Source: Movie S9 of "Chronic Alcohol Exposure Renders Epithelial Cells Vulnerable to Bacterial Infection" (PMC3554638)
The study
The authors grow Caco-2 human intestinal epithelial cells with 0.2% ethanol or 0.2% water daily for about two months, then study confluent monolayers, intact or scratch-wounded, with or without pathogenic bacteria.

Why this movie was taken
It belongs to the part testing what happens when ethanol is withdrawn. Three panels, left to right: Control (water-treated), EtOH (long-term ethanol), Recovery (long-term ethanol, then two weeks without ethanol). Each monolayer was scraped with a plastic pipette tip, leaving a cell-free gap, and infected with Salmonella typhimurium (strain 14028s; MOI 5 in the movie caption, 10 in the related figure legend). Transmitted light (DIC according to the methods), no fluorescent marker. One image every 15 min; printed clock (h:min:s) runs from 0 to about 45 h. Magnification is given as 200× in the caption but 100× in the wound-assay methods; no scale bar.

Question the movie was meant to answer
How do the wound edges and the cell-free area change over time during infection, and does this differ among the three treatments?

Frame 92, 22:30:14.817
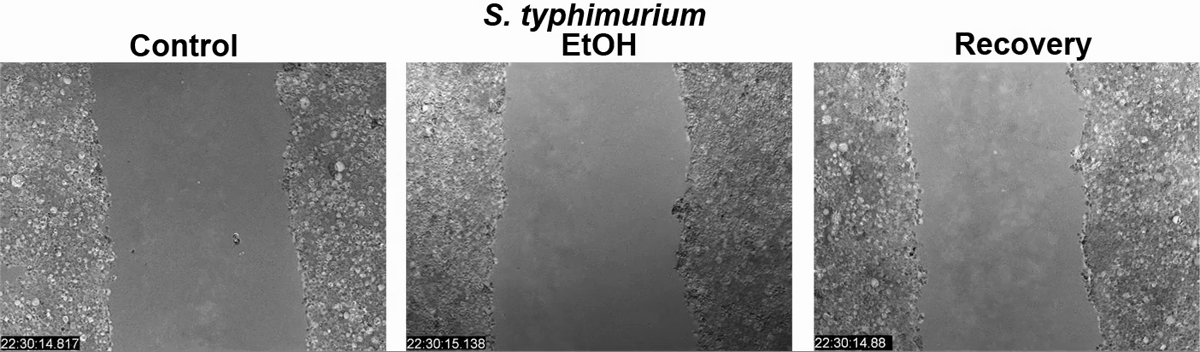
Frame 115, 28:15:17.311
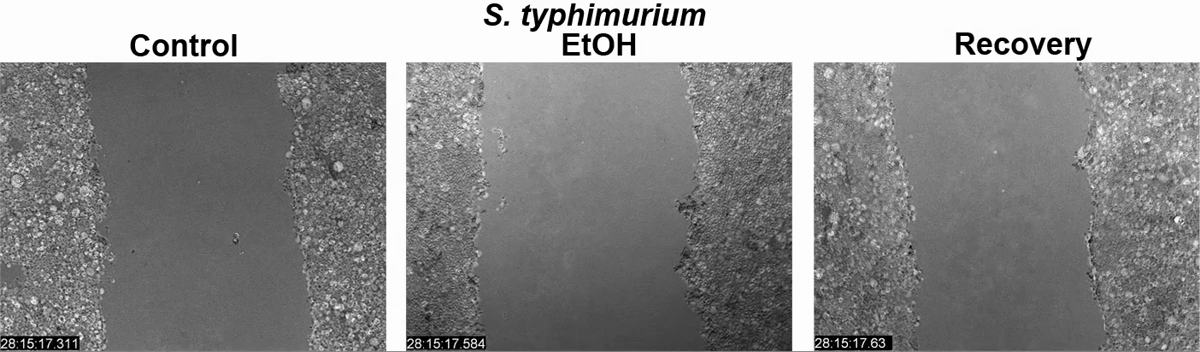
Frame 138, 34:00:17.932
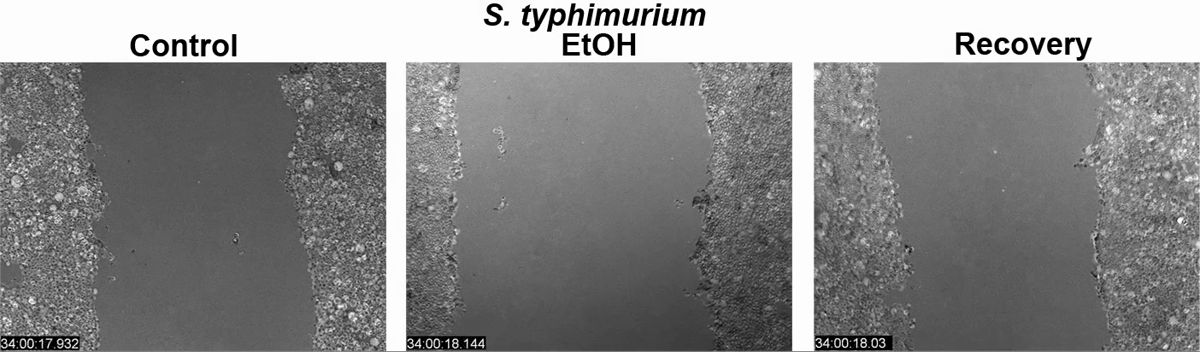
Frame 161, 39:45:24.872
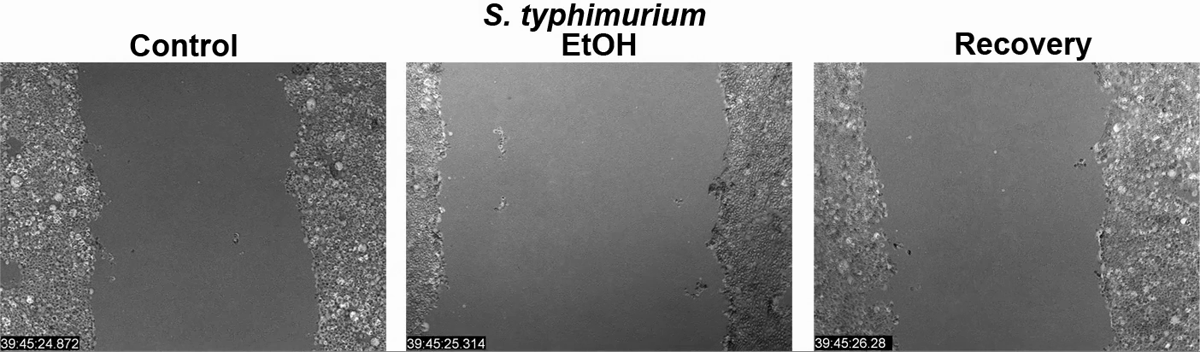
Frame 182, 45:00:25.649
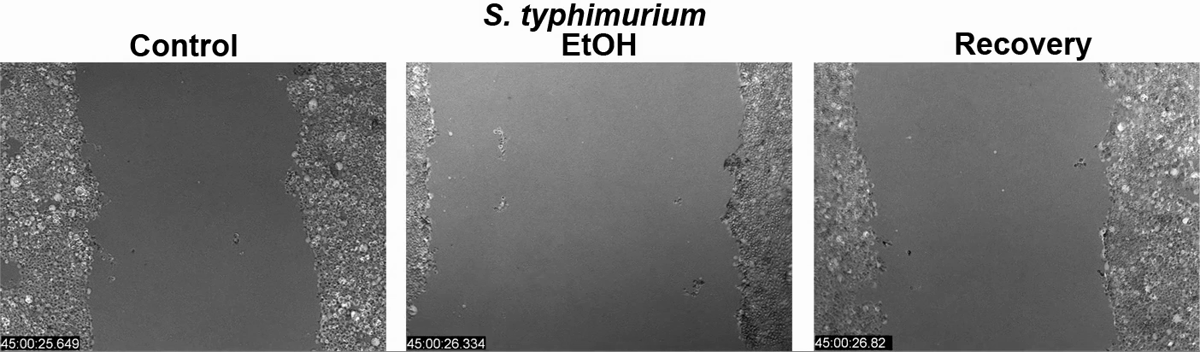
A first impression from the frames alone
Both EtOH sheets shear along the wound in the same direction while parting, a pattern that simple edge recoil does not explain. Seen: both EtOH sheets withdraw and also shift along the wound in the same direction. The dark edge clump travels with its sheet, and deep cells move about as far as the edge. Stranded fragments stay fixed, so this is not stage drift. Established: a stretched monolayer recoiling from a cut moves mainly perpendicular to it, most at the edge, whereas a sheet losing substrate grip can dewet or peel as a body. Inference: the two sides may be joined beyond the wound end, or pulled toward a common contracting or still-attached region outside the field. Gap width alone would then understate the displacement and would depend on the field chosen. Control shows little comparable sliding.

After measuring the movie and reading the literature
Both infected cell sheets slide along the scratch
In one Salmonella-infected, long-term-alcohol wound, both cell sheets slid along the scratch about as far as they pulled apart, each narrowing toward its own point outside the picture, so gap width alone misses much of the movement; the cause was not tested.

When a scratched epithelium loses ground during infection, the usual readout is gap width. In one well, the Salmonella-infected, long-term-ethanol wound of Movie S9, gap width misses a large part of the motion. Cause and mechanism are untested: the replicate wells were not released and no whole-well image, adhesion or force measurement exists.

What is seen: between 26.5 and 45 h the left sheet moves 57 px outward and 56 px up, the right 41 out and 43 up (patch tracks agree). Fragments left on the plastic stay within 0.6 px apart from one poorly matched piece, so the stage did not move. Infected Control shows no along-wound motion; Recovery shows about 3 px, weak but same-signed on both sides. Deep cells on the right travel nearly as far as edge cells. This is 1 of 7 infected wound panels measured and 1 of 3 infected EtOH panels: Pseudomonas wounds retract perpendicular to the cut and Listeria sheets perforate in place.

Motion begins as perpendicular recoil (18-22 h), then turns. I first read the turn as an opening spreading from a centre below the field, because motion lines of the two sides trace back there. A test inside each sheet rejected that. Lower cells point more upward than upper cells in 15 of 16 side-by-window tests, none reversed, as expected for sheets converging on something ahead and opposite to a synthetic source. Each sheet has its own apparent target, up-left or up-right, well outside the frame, though its position is loose. The right side's fast slip comes about 8 h after the left's. The first reader was therefore right about the slide and right to suspect a contracting or still-attached region outside the field, but a single common centre or one joined body fits poorly.

The best reading, about 65%, is body-like contraction of loosened sheets toward separate attached regions. A tear below the field may contribute: bare substrate enters at lower left and the right sheet has a hole. But left slip precedes the visible edge, the hole precedes the right speed-up by hours, and separation of an edge piece does not clearly come first. Medium drag is not excluded.

The paper scores denuded area only. The nearest published case opened is Streptococcus-driven retraction of scratched keratinocyte sheets; perpendicular tension-driven retraction and contractile detachment are also known. What remains is a measured single-well description: a new case of a known kind, and a caution about area readouts, with nothing established about alcohol.

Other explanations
(a) One opening expanding radially from a centre below the field (my first reading; now about 3%). Joint fitting of both sides gave such an origin, but that came only from the difference between sides: within sheets the gradient is opposite to a source in 15 of 16 tests, 0 for it. 
(b) A tear or second free edge below the field releasing each sheet upward (about 15%; can coexist with the best explanation). For: left lower corner rounds off and bare substrate enters from about 31 h; hole in right sheet. Against: left slip began at about 22.5 h, before that edge was visible; the hole is present by frame 126, hours before the right speed-up; right speed-up (about 35.25 h outward) begins no later than the edge piece separates (about frames 143-149), so release is not shown to be the trigger; right sheet still continues to the frame bottom.
(c) One common contraction centre, or both sides moving as one joined body (about 8%). For: same sign. Against: the two sheets' lines diverge upward and slip is about 8 h out of phase.
(d) Medium flow, tilt or handling on loosened sheets (about 7%). For: same direction. Against: ~20 h duration, different timing and direction fields on each side; fixed debris stays. Not excluded.
(e) Alcohol-specific active shear (about 1%): no replicate.
(f) Stage drift (<1%): checks.

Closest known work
PMC8230121 (opened, passages), the nearest: Group A Streptococcus plus plasminogen makes scratch-wounded keratinocyte sheets retract, with integrin beta1 relocalisation and detachment inferred. Same: infection widens a scratch by sheet retraction. Differs: other bacterium and cells; edge position only, no along-wound slip in the passages read.
PMC3167843 (opened, passages): uninfected epithelial denudation with PIV; tension-driven retraction perpendicular to the wound over many cell diameters. Differs: minutes, perpendicular.
PMC6398478 (opened, only abstract/summary returned): contraction detaches epithelial monolayers from tube walls. No wound or infection.
PMC3554638 (source, opened): area only.
Left as new: a measured description, in one well, of both wound sheets slipping the same way with separate convergence and timing. Searches found no such report in titles and abstracts.

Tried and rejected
My first explanation, radial outflow from below the field, was tested within each sheet and failed. Hole or anchor release as trigger: order in time does not support it, and the automatic hole measure failed (zero while visible), so timing is by eye. First Control reference boxes missed the marks, redone in a check. Late left affine fits in a check were contaminated by still fragments; late left exx values in a check (+0.03) remain unreliable. S4 PIV after 10 h suffers from darkening and holes. S5 PIV shows no coherent slide but matching falls as cells die.

